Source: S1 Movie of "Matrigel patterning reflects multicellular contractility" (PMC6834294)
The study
The authors seed several cell types (endothelial, fibroblast, epithelial carcinoma, colon carcinoma) on a layer of Matrigel, a soft extracellular matrix gel, film them by time-lapse, measure cell-covered and cell-free areas, and compare the recordings with a computational model of cell mechanics.

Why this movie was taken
It is the endothelial example in the basic description of the assay. Primary human cardiac microvascular endothelial cells (HMVEC-C), untreated, were seeded on Matrigel at 1600 cells/mm2 (subconfluent). Phase contrast, 10x objective, no fluorescent marker; a single panel. Fields in this study were stitched from adjacent images, so straight seams may be visible. Scale bar 500 µm. The printed clock runs from 0 h to 24 h over 72 frames (about 20 min per frame if even); the caption instead says 12 h, and the methods give one image every 10 min, so the true time scale is uncertain.

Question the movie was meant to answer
How does the arrangement of endothelial cells on a soft matrix change with time after seeding, if at all, and does the gel itself move?

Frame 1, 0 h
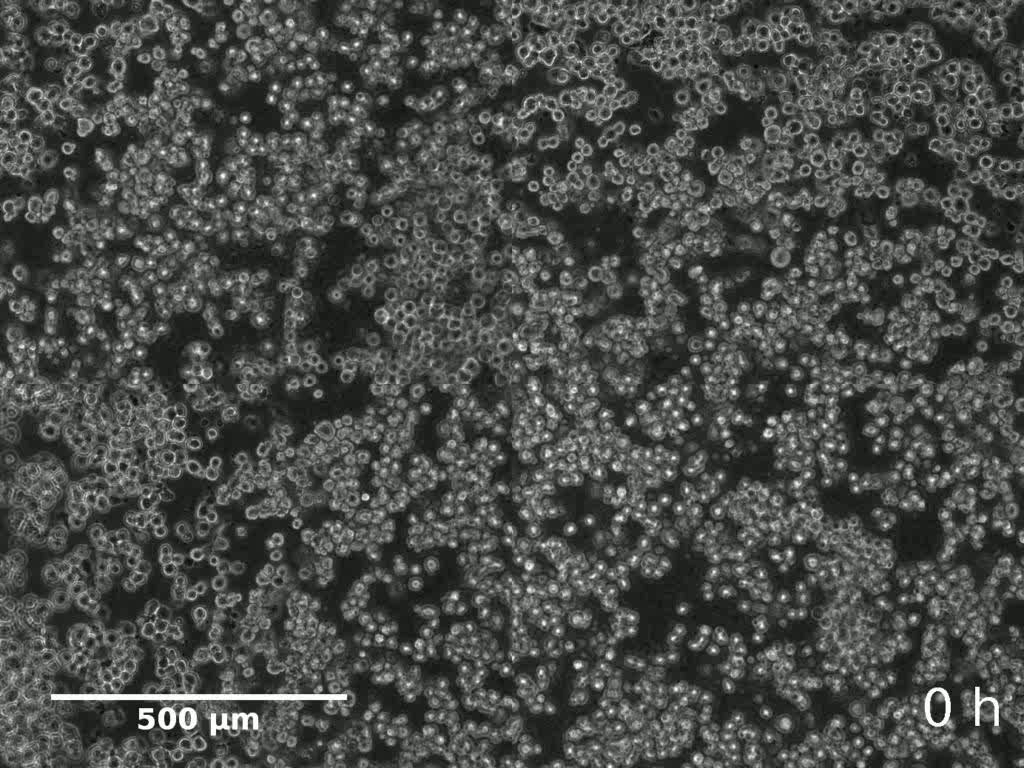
Endothelial cells line blood vessels, and on Matrigel, a soft gel rich in laminin and collagen IV, they commonly rearrange into cords around cell-free spaces. In other work, this begins when integrins grip the matrix and actomyosin pulls on it, while VE-cadherin and other junctions hold neighbours together. Cells could gather by crawling, by tugging on each other, or by dragging a gel soft enough to deform under them. The experiment asks how far these cardiac microvascular cells reorganise, and whether the gel travels with them.

At 0 h the cells have landed but show little sign of spreading: nearly all are round, refractile bodies about 15-20 µm across, without obvious protrusions, as expected when freshly detached cells still have a contracted cortex and few mature adhesions. They already form irregular clumps and short chains separated by patches of bare gel, with no clear cords. This patchiness probably reflects uneven settling and early sticking, since rounded cells have had little chance to migrate. Many cells touch, but phase contrast cannot show whether junctions have formed. Some clumps look piled up or out of focus, so cells may lie at different heights on an uneven gel. A single frame cannot reveal force or gel movement.

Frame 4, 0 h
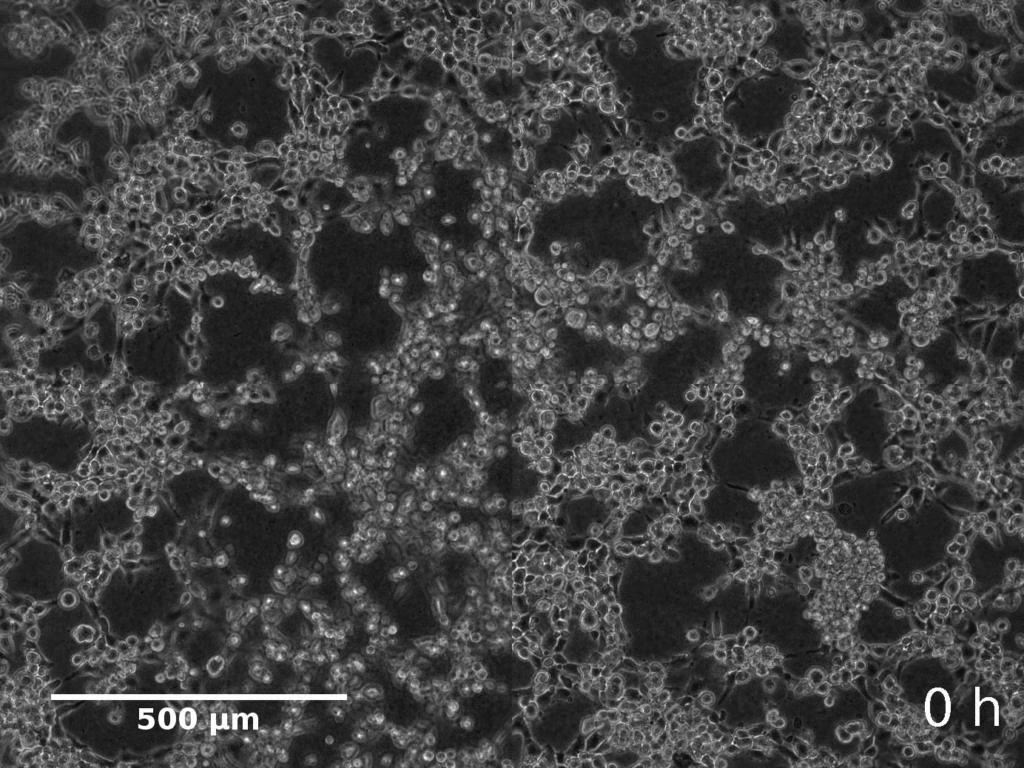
The endothelial cells have switched from passive settling to active adhesion and are gathering into a coarse network. Patches of bare gel widen and merge first, while the cells are still round; by the end, many cells at clump edges have elongated or sent thin processes across the gel and toward neighbouring clumps. These protrusions are probably driven by actin polymerisation and anchored by new integrin contacts with laminin, though sharper focus in parts of the last frame makes them easier to see.

The cells now form thick, irregular strands around rounded gaps, many 100-200 µm wide. Because gaps grow before most cells elongate, crawling by spread cells is unlikely to explain all the early gathering. Short-range sticking, contraction between touching cells, local gel deformation or drift of loosely attached cells could contribute. Many cells remain round within dense clumps, so spreading is uneven. The gel has no clear landmarks here, so its movement remains unresolved.

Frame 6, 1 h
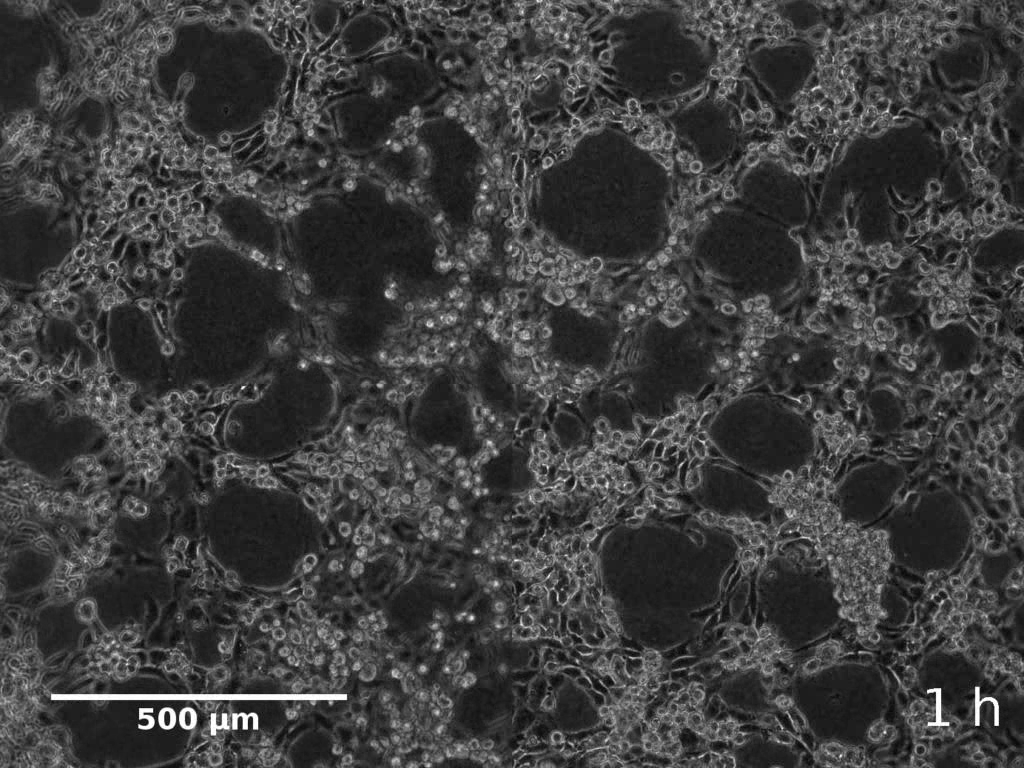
The endothelial network is becoming mechanically connected: more cells spread and link up, and the ragged gaps between them become rounder and smoother. Elongated cells now curve along many gap rims, and single cells that lay in the gaps have mostly joined the borders. Such arcs are what a taut edge would form, so actomyosin in linked rim cells is probably pulling along the border, although spread cells simply aligning along the edge could look similar.

Gaps change in two ways. Some enlarge as their rims retreat, one growing from roughly 150 to 220 µm across its shorter axis. Others are divided: a clump beside a long gap first extends processes, then its cells meet the opposite strand, leaving separate rounded spaces. Protrusion and bridging therefore now contribute, beyond the early clumping.

Many cells inside thick clumps remain round, perhaps because they have less access to matrix. Gel movement is still unresolved, as rim motion alone could reflect crawling, cell-cell pulling or gel dragging.

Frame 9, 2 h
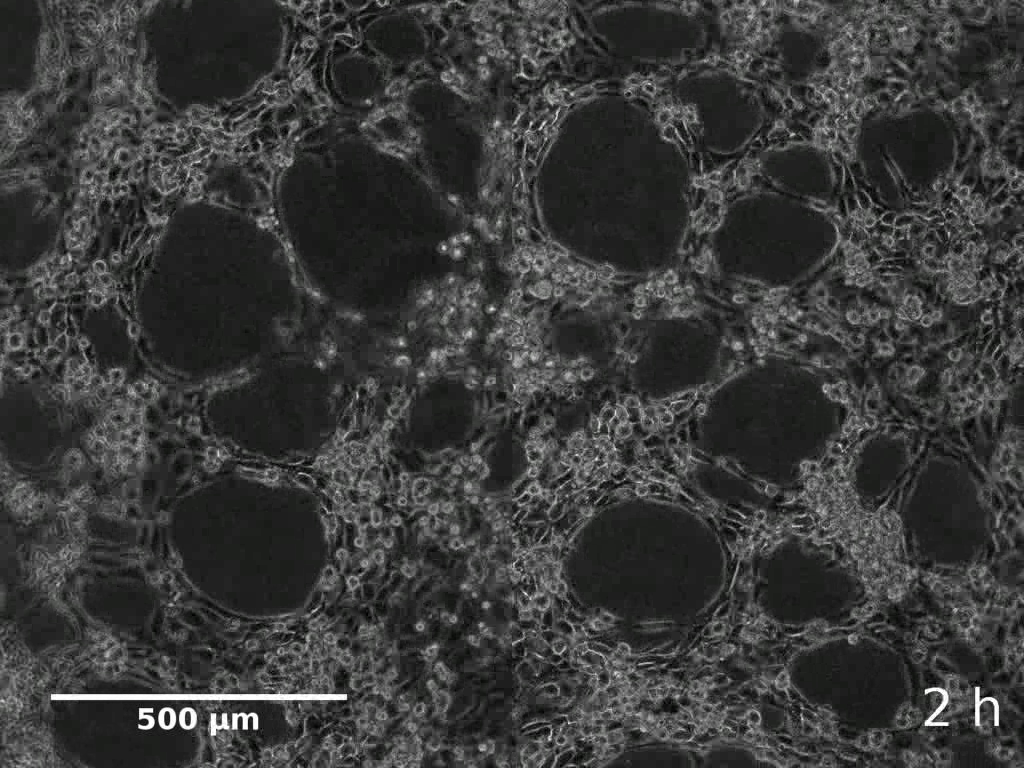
The endothelial network is coarsening: already large cell-free gaps expand and round up while several small neighbours shrink. The gap below and left of the field's centre widens from roughly 190 to 265 µm, and concentric rows of elongated cells now wrap it. Beside other expanding gaps, small ones narrow to slits. Uneven pulling would do this, with stronger or better-connected rims drawing cells outward and compressing the gaps next door; cells spreading into the small gaps could contribute.

The broad, loose bridge between two large gaps thins into a nearly straight strand as both rims advance on it, consistent with tension, probably carried by actomyosin across cell-cell contacts. Rims also lose their lobes: projecting cells are drawn back into the border, and fine cell processes cut off the lower bay of one large gap. More cells are elongated than an hour ago, but round ones persist in the thick clumps. Neighbouring rims shift together in places, which fits linked cells or a dragged gel, and no reliable gel landmark separates the two.

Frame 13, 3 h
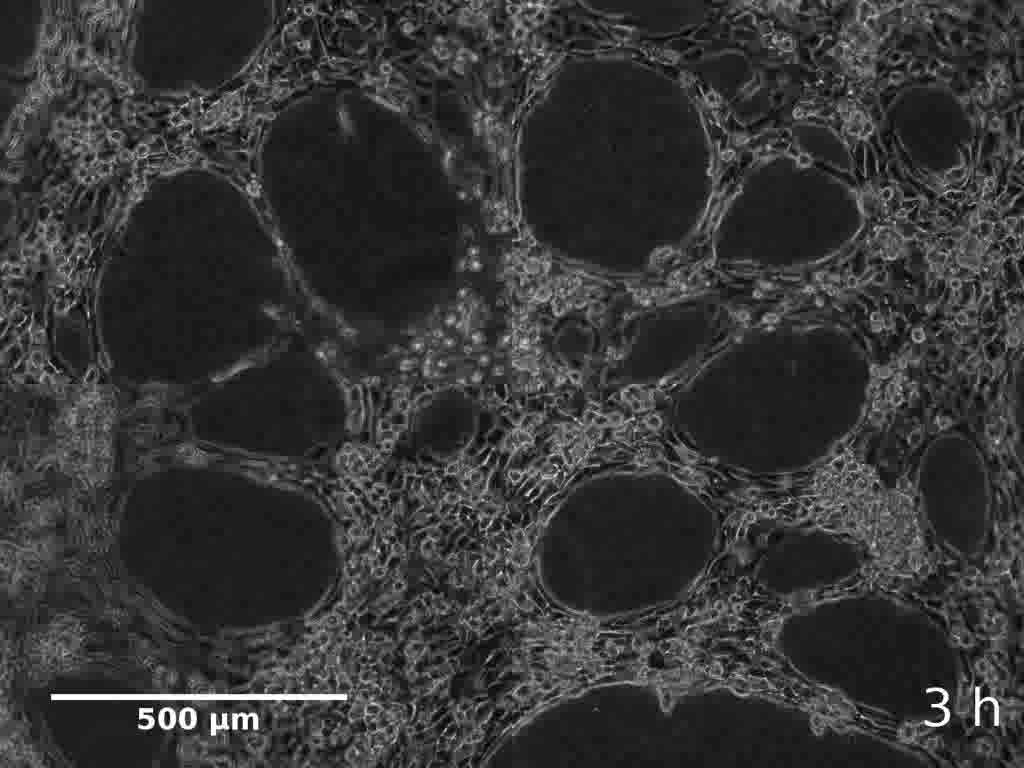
The endothelial network is still coarsening, but gaps now also grow by merging as the bridges between them fail. At the bottom of the field, a thin cellular strand separates two gaps, then loses its span. A short stump is left hanging from the retreating rim of one broad gap, as a tensed strand would do after breaking or detaching, though its lower end lies out of view. In a large upper-left gap, a short process that hung from the upper rim is left behind as that rim retreats. No wall crossed the gap there beforehand, so it is probably a trailing cell or process, not a broken partition. The walls around its neighbours have thinned to narrow cords.

Other large gaps simply widen, the lower-left one from about 270 to 365 µm. Meanwhile several small gaps beside the expanding ones flatten or close, supporting the idea that strongly pulling rims compress their neighbours.

The rims shift in different directions, so stage drift alone cannot explain the motion. Linked cells are moving as sheets, either over the gel or with it; the gaps show no usable detail yet, so the two cannot be told apart. Lower-centre cells look more elongated, partly because focus improved there.

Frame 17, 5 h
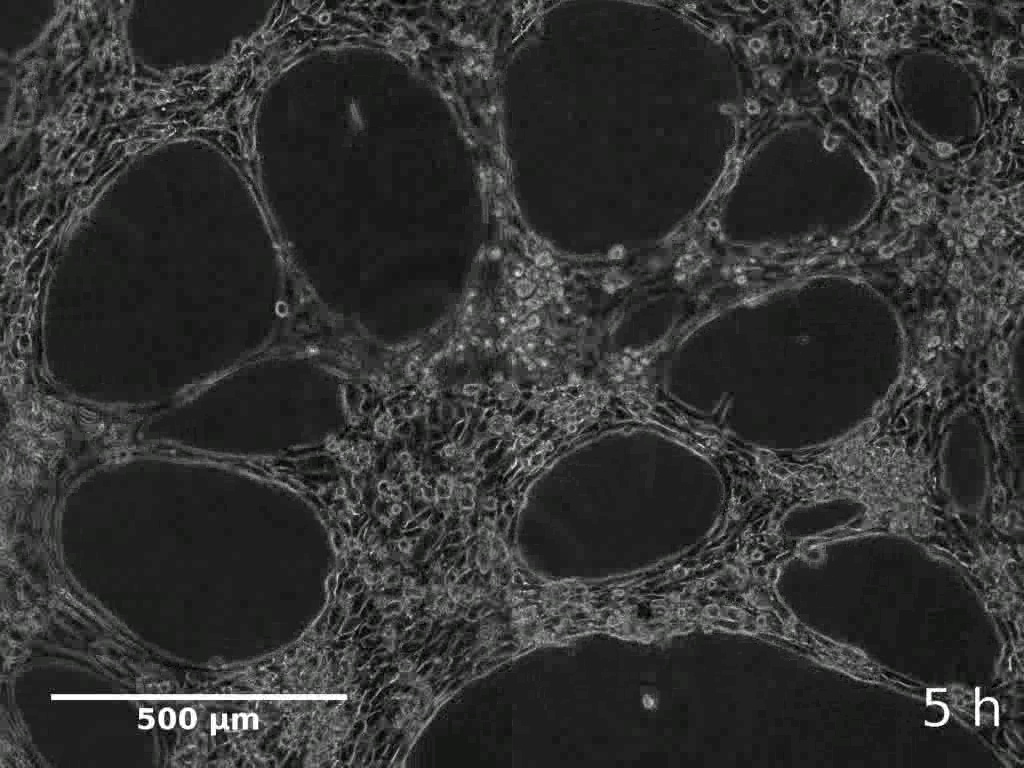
The endothelial network keeps coarsening, concentrating its cells into fewer, denser cords as large gaps expand at the expense of small ones. The lower-left gap widens from about 365 to 465 µm, whereas a small round gap left of centre and several beside large rims close progressively; others flatten to slits. The hanging stump is absorbed into a smooth rim, as expected of a contractile border, probably pulled by actomyosin.

A round body now enters the bottom gap directly in line with the stump and travels about 100 µm toward the rim, while the rim itself retreats only about 50 µm. A body merely riding a dragged gel should not outrun the cells that drag it, so it is probably a cell from the broken strand being drawn in on a tether too thin to see, or moving by itself. A faint speck in the right-centre gap moves about 40 µm, between the displacements of its two rims, as stretched gel would allow. The trailing process in the upper-left gap stays almost fixed while the nearest rim retreats about 70 µm, but its depth is unknown. The gaps are recorded too coarsely here for the gel surface itself to be followed.

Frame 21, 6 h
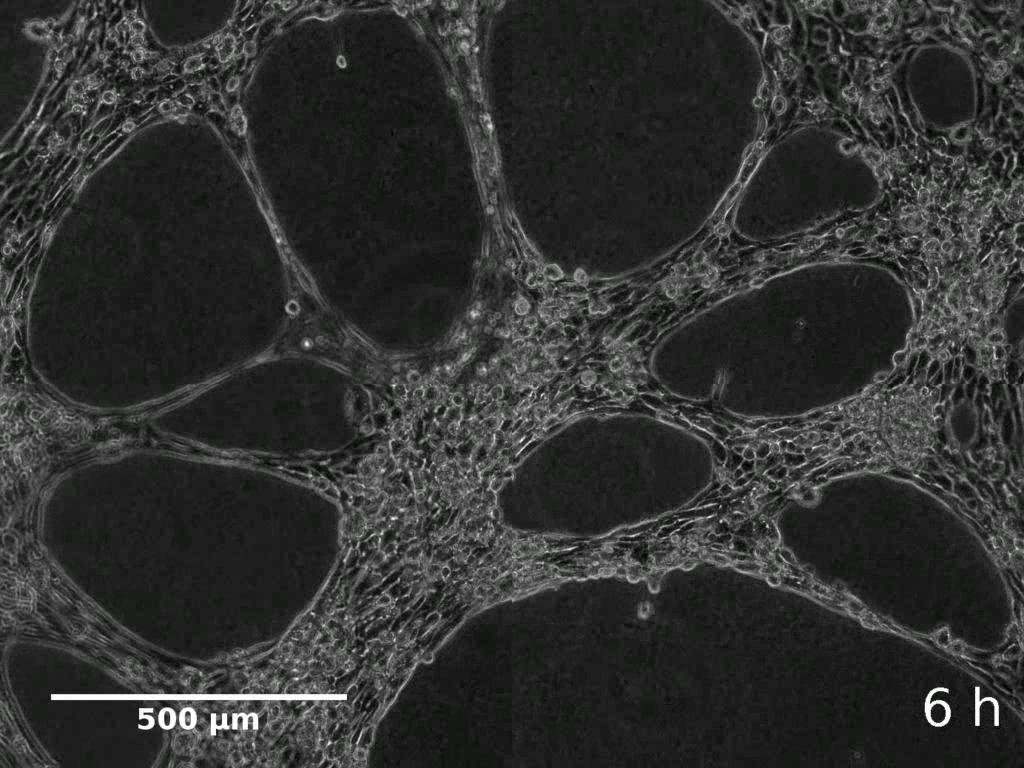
The endothelial network is still coarsening, as its large gaps force small ones shut. The slit above the lower-right gap flattens and disappears while that gap's upper rim advances about 100 µm; the faint gap right of centre is lost too. The centre gap flattens from about 250 to 200 µm, while the lower-left gap widens to about 500 µm. Where the slit closed, cells now look like packed polygons, whereas in narrow walls they lie parallel to the strand, as expected along a line of tension.

The round body in the bottom gap advances steadily by about 150 µm while its rim moves about 105 µm. It keeps outrunning the border and a small cell now lies between the two, so a tether or active movement explains it better than gel dragging. The right-centre speck shifts only about 25 µm, no more than its upper rim and less than half as far as its lower rim, as a stretched gel would allow. The trailing process in the upper-left gap stays put until about 5 h, then appears as a round body that moves about 90 µm toward the rim, apparently on a thin thread, so it is probably another tethered cell.

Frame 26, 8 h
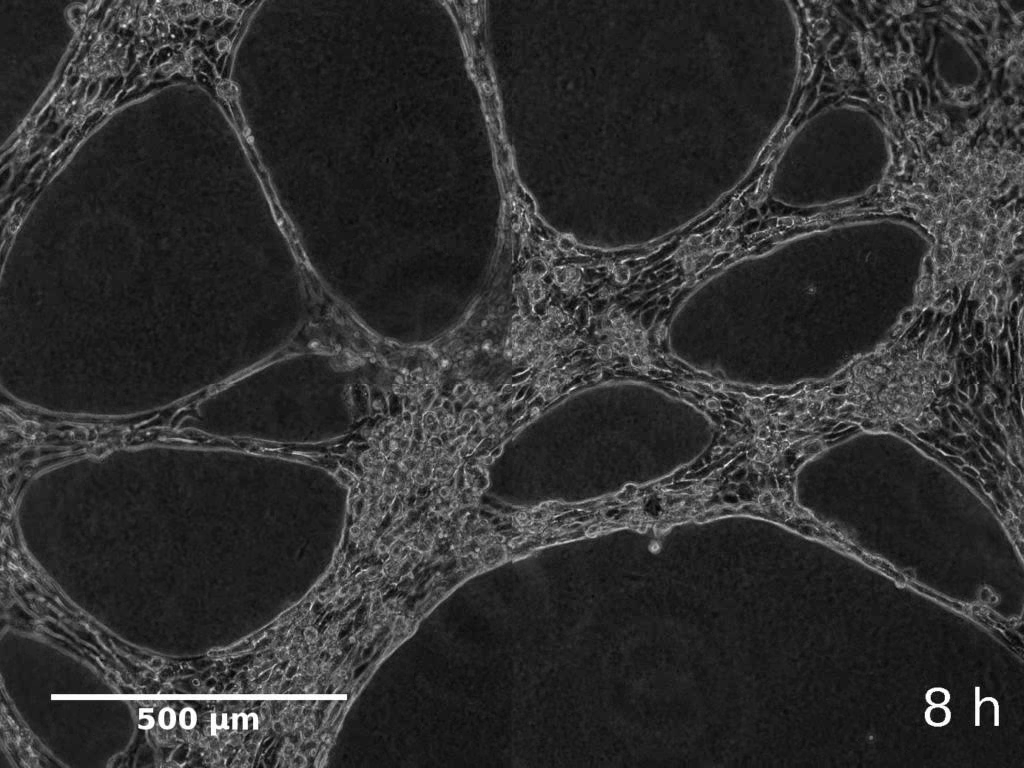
The endothelial network keeps coarsening while linked cells smooth their borders. The small gap at the right edge closes, the upper-right one shrinks from about 110 to 65 µm wide, and the narrow left gap zips up from one end as its two cords merge. Its neighbours expand, the lower-left gap from about 500 to 555 µm. A process projecting into the right-centre gap shortens steadily into the rim, and the cord above the bottom gap thins, as expected if contractile cells pull along it. The round body in the bottom gap hangs on a short stalk and its distance from the advancing rim roughly halves, so it is probably a tethered cell being reeled in.

The gel itself can now be followed: a faint mottling inside the bare gaps becomes visible and shifts as a coherent sheet, which loose debris in the medium would not do. In the right-centre gap it moves about 50 µm up and to the right, and the speck there about 60 µm in a similar direction. It moves about 30 µm upward in the top gaps, but only about 15 µm, up and to the left, in the lower-left gap. Stage drift alone would move every gap equally, so the cells are dragging the gel, by different amounts in different places.

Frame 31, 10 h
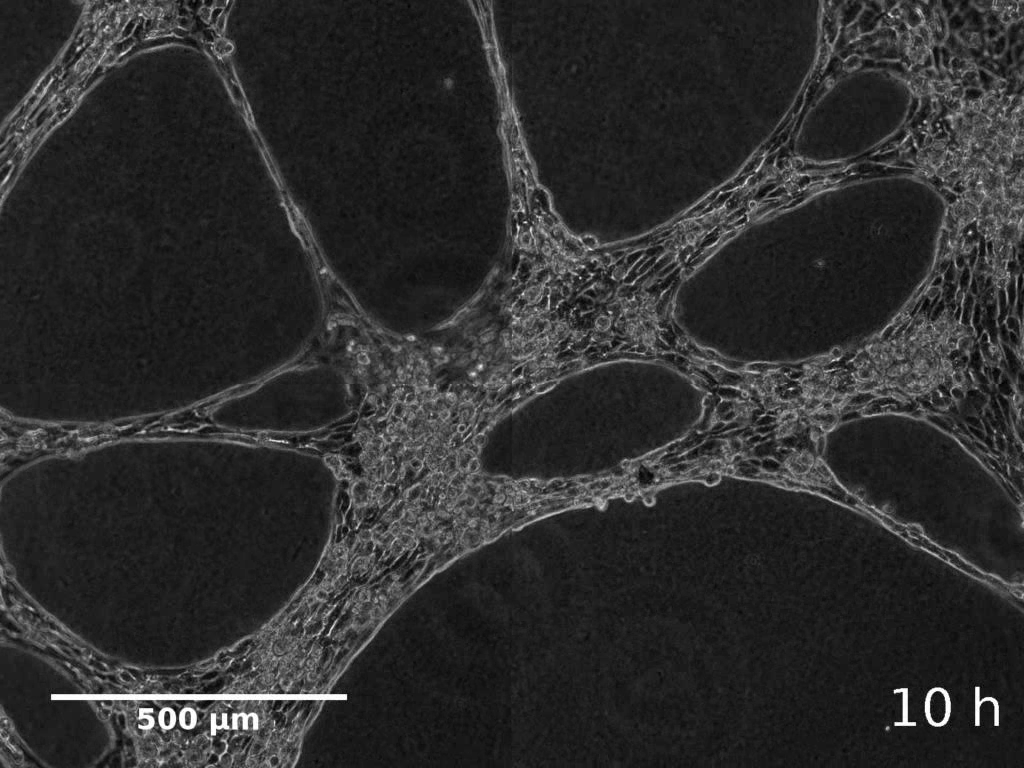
The endothelial network keeps pulling itself into fewer gaps, and the gel is clearly moving with it. The narrow left gap keeps zipping shut, from about 270 to 230 µm long, and the smallest upper-right one is no longer visible. Meanwhile the upper-left gap lengthens as its apex retreats about 70 µm. In the junction left of the right-centre gap, more cells now lie elongated and parallel, probably aligning along tension. The tethered body has reached the bottom rim.

Bare gel in the bottom gap is drawn toward the strand above it, by about 30 µm close to the cells and about 25 µm deeper in, while the border itself advances about 65 µm. In the lower-left gap the gel instead moves about 13 µm leftward, and in the top gaps 20-25 µm upward, so each area follows its own surroundings. In the right-centre gap the gel and its speck rise together by about 40 µm, between the movements of the two rims. Motion that weakens away from the cells is what a gel pulled by them would show, while the faster border means that cells also slide over it or compact it beneath them. One speck appears abruptly in the top-centre gap, so not every particle belongs to the gel.

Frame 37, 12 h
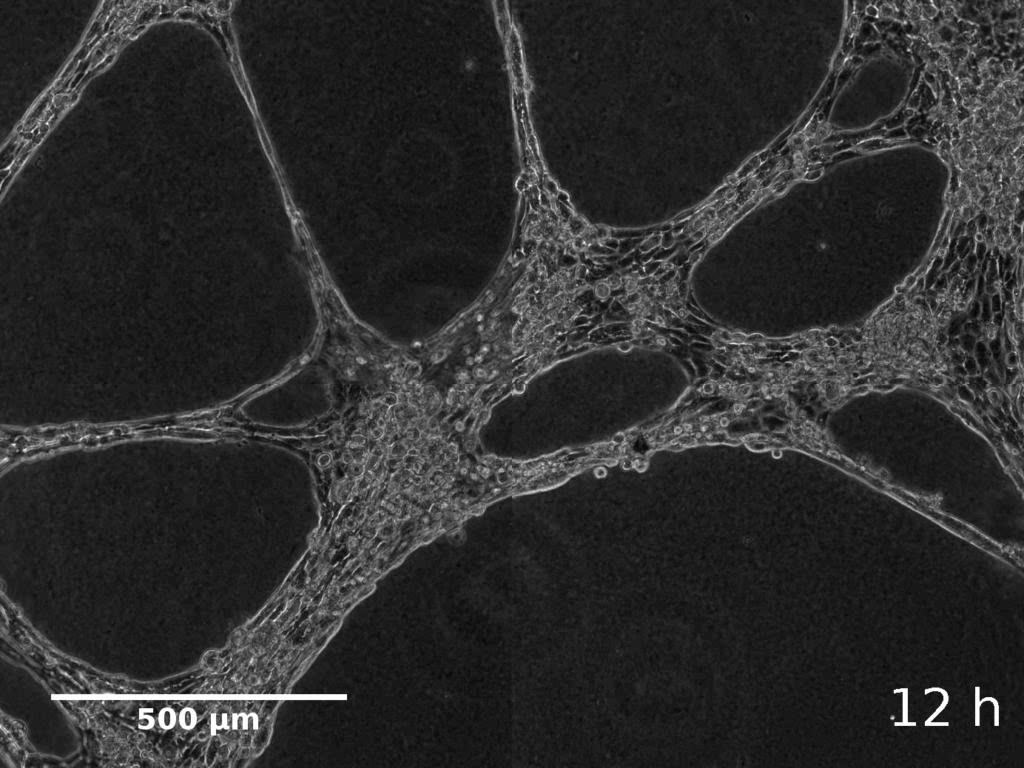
The endothelial network is still coarsening, and the closure of its smallest gaps shows no sign of slowing. The left gap zips from about 230 to 150 µm long, and the remaining upper-right gap shortens from about 190 to 130 µm. Meanwhile the bottom gap's rim advances leftward by roughly 70 µm, pushing or pulling the strand beside the lower-left gap with it. Linked rim cells are probably still contracting, with tension carried through the junctions.

The gel keeps following the cells, but less far. In the bottom gap it moves about 35 µm close to the upper border and about 25 µm deeper in, fanning out toward the strands on either side, while the border advances about 60 µm. This spreading pattern stretches the bare gel and fits pulling from the surrounding cells, whereas drift would shift it uniformly. In the right-centre gap the gel and its speck rise together by about 30 µm and the rims by 30-50 µm, so cells there advance as fast as the gel or faster. The speck in the top-centre gap is different: it glides about 45 µm toward the right-hand cord while the gel around it moves only about 15 µm, so it is probably tethered or moving by itself.

